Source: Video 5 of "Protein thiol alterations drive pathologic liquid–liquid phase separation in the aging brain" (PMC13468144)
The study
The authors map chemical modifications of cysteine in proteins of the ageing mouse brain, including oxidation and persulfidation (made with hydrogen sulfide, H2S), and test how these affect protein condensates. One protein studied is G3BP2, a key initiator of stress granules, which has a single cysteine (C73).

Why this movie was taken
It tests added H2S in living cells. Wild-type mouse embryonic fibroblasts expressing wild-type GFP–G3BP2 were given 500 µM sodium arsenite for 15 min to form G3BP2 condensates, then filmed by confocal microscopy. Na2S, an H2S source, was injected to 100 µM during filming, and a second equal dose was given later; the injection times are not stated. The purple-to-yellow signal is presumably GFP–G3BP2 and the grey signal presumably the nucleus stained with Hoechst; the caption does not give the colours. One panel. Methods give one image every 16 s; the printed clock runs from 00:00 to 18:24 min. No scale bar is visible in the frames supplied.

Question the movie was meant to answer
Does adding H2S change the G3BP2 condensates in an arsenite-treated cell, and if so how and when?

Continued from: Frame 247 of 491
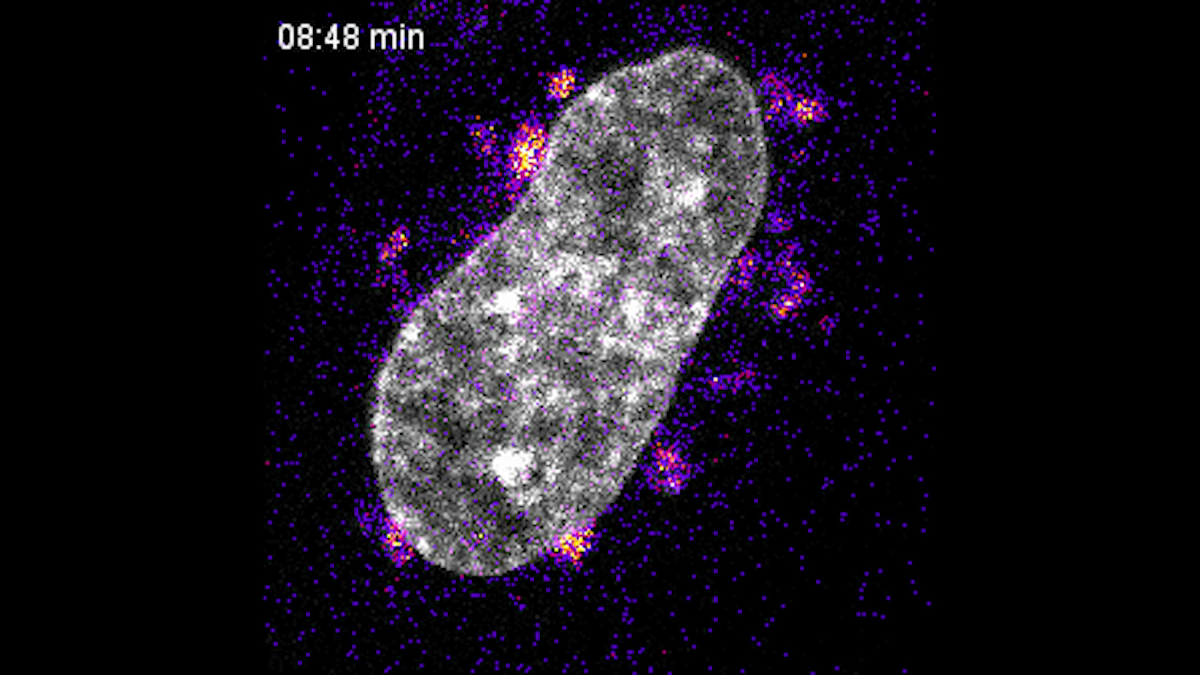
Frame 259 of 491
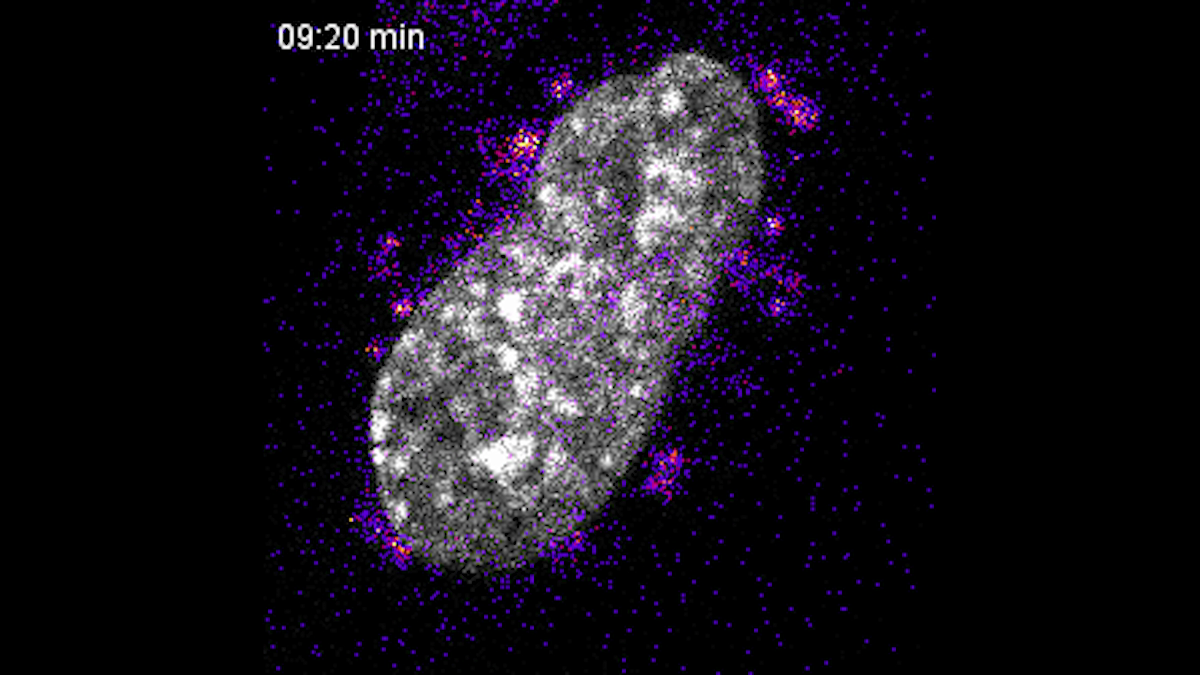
Several G3BP2 condensates lose signal soon after the second H2S dose, but the optical section shifts through the cell at the same time, so this does not yet show dissolution. The bright focus at the lower pole, on the same side as the lower-flank focus, drops sharply by 09:04 and is only haze by 09:20. The flank focus and the one beside the upper lobe hold until 09:04, then weaken. Meanwhile, the upper-flank cluster gains a bright spot on its nuclear side, and small foci appear along the lower lobe's opposite rim, which uniform disassembly would not predict.

The nucleus changes in step: its rim softens, its waist deepens and new chromatin clumps emerge. My test required dimming with a sharp rim, so it is not met. A similar sequence followed the first dose and largely reversed, so each injection may disturb focus or cell shape. H2S-driven G3BP2 release could add to the loss; these granules' return with a sharp rim would again argue against it.

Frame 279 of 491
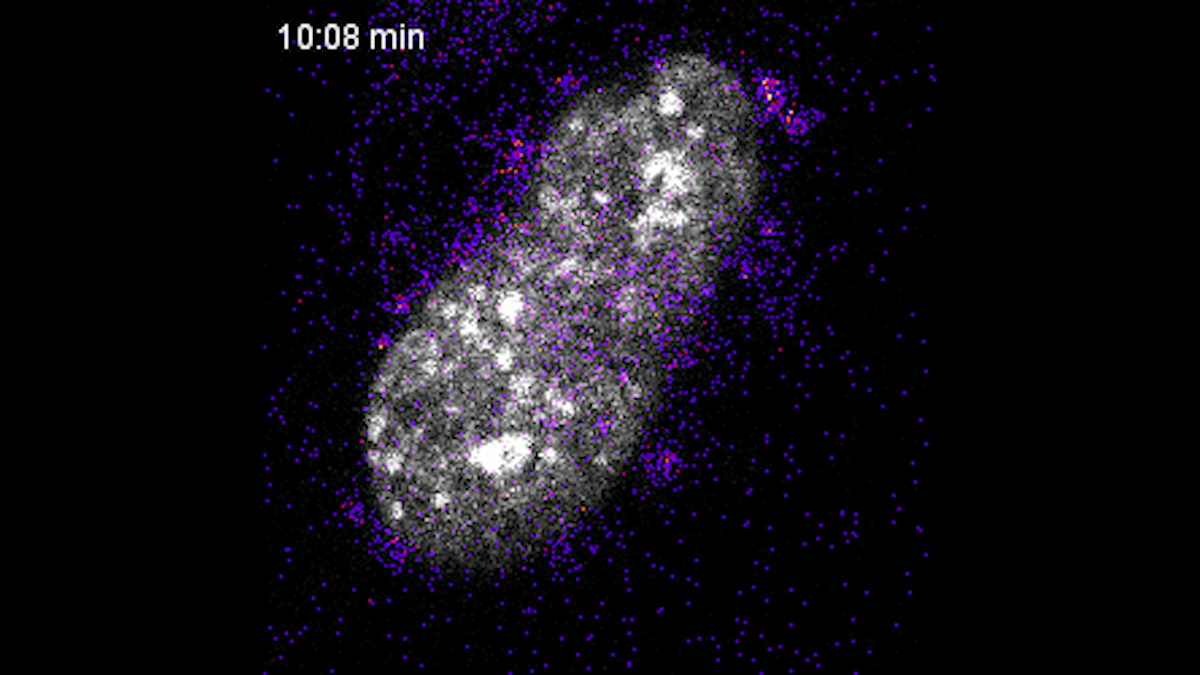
Nearly all the visible G3BP2 condensates lose signal in the first minute or so after the second H2S dose. Either G3BP2 is leaving them or the cell is still slipping out of the section, and these frames cannot separate the two. The focus beside the upper lobe, the lower-flank focus and the ragged pair beside the waist lose half or more of their signal by 09:36, and nothing compact remains at the lower pole. A small focus above the waist stays bright then, weakens by 09:52 and is haze by 10:08. The upper-flank cluster lasts longest, thinning into two frayed spots, so the loss is broad but staggered.

The main chromatin clumps keep their layout, so a large jump in height is unlikely. However, the rim blurs again and G3BP2 haze spreads at the waist, over DNA that is dimming, as after the first dose. The haze may therefore be overlying cytoplasm rather than released protein. H2S-driven loosening is plausible, but my sharp-rim test remains unmet.

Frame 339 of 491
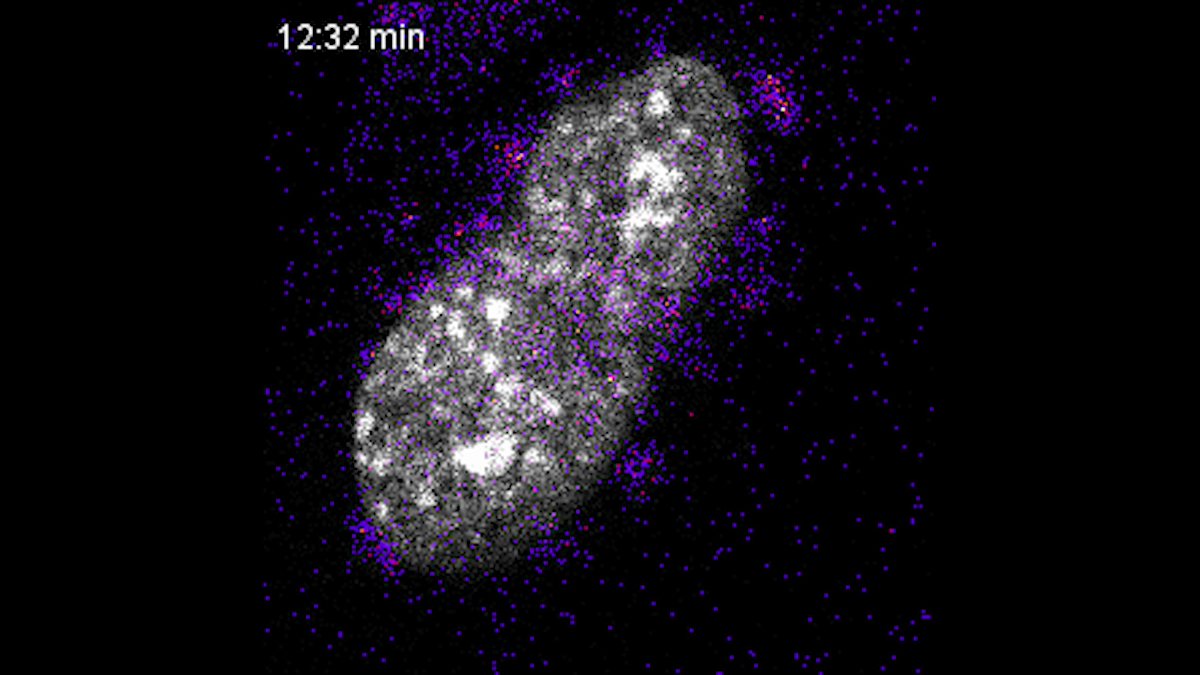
G3BP2 still marks a few residual condensates about four minutes after the second H2S dose, but most remain faint and loose, so partial dissolution is now more plausible. Signal reaches its low around 10:56–11:12, deeper than after the first dose, when the focus beside the upper lobe and the lower-flank focus are little more than haze. The upper-flank cluster alone keeps a small bright core. The focus beside the upper lobe regains a core by 11:44–12:00 and keeps it at 12:32. The lower-flank focus returns only as a weak cloud, and nothing compact remains at the lower pole.

The nucleus again moves in step: its rim is softest at 10:56 and sharpens from 11:12, so part of this dip and recovery is probably the section shifting. What differs from the first dose is that recovery is weaker at a similar rim sharpness. That only partly meets my test, because the lower pole stays soft and the chromatin keeps its post-injection pattern, suggesting the section has not returned to its earlier height. The diffuse pool shows no rise, so G3BP2 release remains unproven.

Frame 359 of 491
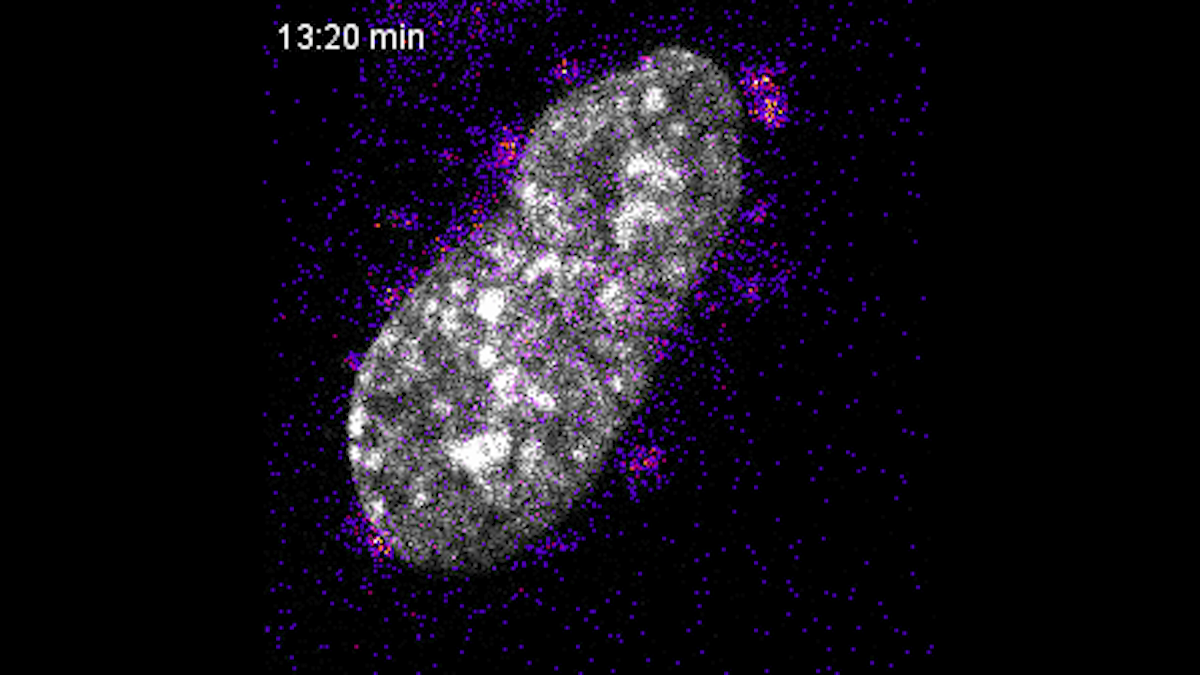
The G3BP2 condensates regain signal about four and a half minutes after the second H2S dose, as the nucleus returns to focus, so much of the post-injection loss was again probably not dissolution. The foci on both sides of the upper lobe strengthen from 12:48 to 13:20, the upper-flank one resolving into two bright adjoining cores. The lower-flank focus tightens from a cloud by 13:20, and the low focus on the lower lobe's other side shows a small core.

Over the same interval the nuclear rim sharpens, now including the lower pole, and DNA fills in the waist. The section is therefore probably moving back toward mid-nucleus.

Recovery is incomplete, and not only because of the section. At a nuclear rim and chromatin pattern much like those of the fall (09:20–09:36), the condensates now carry roughly a fifth to two fifths less G3BP2 signal. The lower-pole focus, bright at 08:48, has not returned, and the sites beside the waist remain mostly haze. Partial G3BP2 loss still being made good as H2S escapes would fit this; so would photobleaching or a different tilt of the cell.

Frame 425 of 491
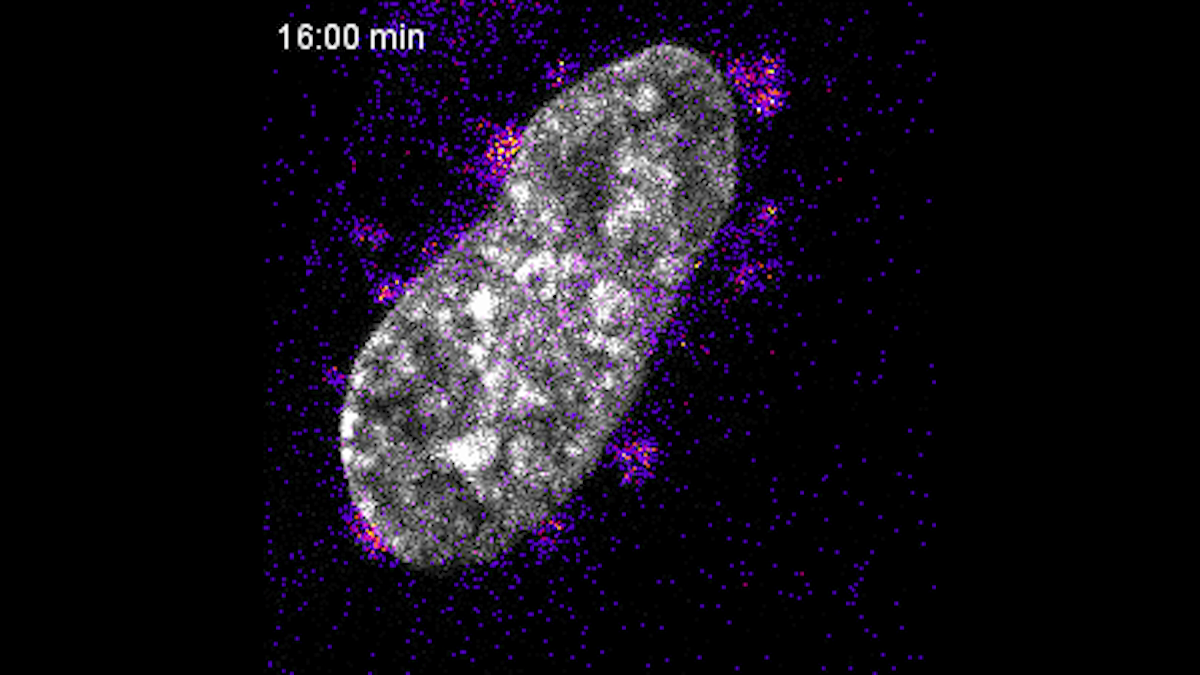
G3BP2 condensates persist about seven minutes after the second H2S dose, and several look stronger, so that dose has not cleared them. The focus on the waist side of the upper lobe brightens from 13:36 and stays prominent. The two-core granule across the lobe loosens and spreads into about three adjoining spots by 16:00, perhaps repacking without coalescing. The lower-flank focus becomes fuller, while the lower pole regains only faint signal.

Small cores reappear at sites beside the waist, so G3BP2 had not permanently left all of them. They flicker between time points, as expected for small granules drifting through the section.

Most of the brightening comes by 13:52, while the nuclear rim is still sharpening, so the section's return probably explains much of it. The total then levels off and dips around 15:44 at an unchanged rim before recovering by 16:00. At 13:52 it is about two thirds to three quarters of what the cell showed at 08:00–09:04 with a broadly similar chromatin pattern. G3BP2 could be rejoining granules as H2S escapes and stress lingers, but the level before the second dose has not been reached.

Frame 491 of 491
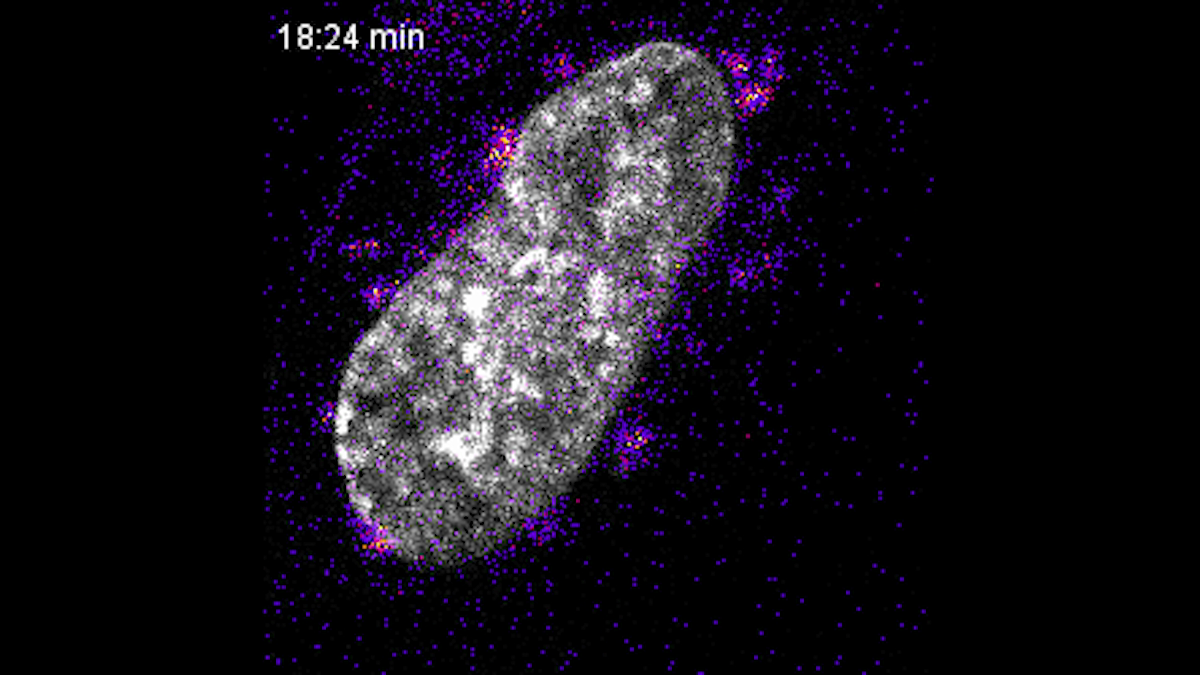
The cell ends the recording with G3BP2 still in condensates nearly ten minutes after the second H2S dose, so the two doses have not cleared them. Their total signal holds from 16:16 to about 17:20, then falls by roughly 30% by 18:24, to about 40% of the 00:00 value. The granules on both sides of the upper lobe persist. The one across the upper lobe remains three adjoining spots at 18:24, so its parts still touch without fusing. The low focus on the lower lobe also keeps a core, but the once-bright lower-pole focus remains only faint haze.

The late loss is strongest on one side: the foci beside the waist turn to haze by 17:36–18:08, and the lower-flank focus weakens, regaining only a small core. The pair on the opposite side of the waist remains. Chromatin keeps its main pattern, but the rim softens along the lower flank where foci fade, so a slight nuclear tilt is plausible. Local G3BP2 release is also possible, though no diffuse rise supports it.

Overall, the movie fits partial, reversible loosening by H2S but does not demonstrate it. Whole-cell volumes and buffer injections in the same cells would be needed to test that.

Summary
From other work, arsenite stalls translation, and G3BP2 binds the exposed mRNA to build stress granules that exchange protein with the cytoplasm. At 00:00 this fibroblast already holds about ten prominent G3BP2 condensates around a lobed nucleus. If the title cards mark the injections, H2S arrives between 00:00 and 00:32 and again between 08:00 and 08:48. The condensates look slightly brighter at first each time. After the first dose, their signal falls sharply from 00:48, reaches about a fifth of the starting value at 02:56, and returns to about 85% by 08:00. After the second, it falls from 09:04 to about a tenth at 11:12, then recovers only to about 60% by 13:52, drifting to about 40% at 18:24. The nuclear rim blurs and sharpens in step, so the cell was probably moving relative to the optical section. Several condensates persist at the end.

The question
The movie answers partly. G3BP2 condensates dim within about a minute of each apparent dose and recover over minutes (frames 1, 64, 91, 217, 279, 305 and 491). Recovery over minutes would suit loss of H2S, whose half-life in plates of human colonic cells was 3–4 min [PMC8165552]. Much of the change is probably the section moving: the dim frames 64 and 279 share one chromatin pattern, frames 1 and 217 share another, and frame 491 lies between. Section shift does not obviously explain everything, however. At a matched rim and chromatin pattern, condensates are usually a fifth to a third dimmer on the way back than on the way down, and they halve between 02:08 and 02:56 while the nucleus hardly changes. Partial, reversible loss of G3BP2 is therefore plausible, but no rise in diffuse G3BP2 confirms release, and neither dose clears the cell.

The companion movie of C73S G3BP2 offers a comparison. Apart from one out-of-focus time point, its condensates stay within about 15% of their starting signal for some 13 min through two doses, then decline slowly. That supports a role for C73, but its nuclei also stay in focus, so it does not control for the section shift seen here.

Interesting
First, the nucleus repeats nearly the same change after both doses: briefly sharper, then softer rim, deeper waist and similar chromatin clumps. The cell could be changing height or volume, or injection could be shifting focus. I am confident of the repeat, not the cause. Z-stacks with beads fixed to the coverslip, and buffer injections, would separate these.

Second, the condensates respond unevenly. After the first dose one low focus keeps a core through the dip while others vanish; after the second, the upper-flank cluster lasts longest and the lower-pole focus scarcely returns. Height in the cell could explain this, or granules may differ in how firmly they hold G3BP2. My confidence in the second is low. Volume imaging, with photobleaching recovery before and after H2S, would test it.

Third, G3BP2 granules touch without visibly fusing, and return near their old sites: the upper-flank cluster still shows about three spots from 16:00 to 18:24. They may be gel-like, have stable cores, be tethered to perinuclear structures or lie at different heights. My confidence is moderate that they do not fuse, low for tethering. Tracking granules in volumes alongside ER and microtubule markers would test it.

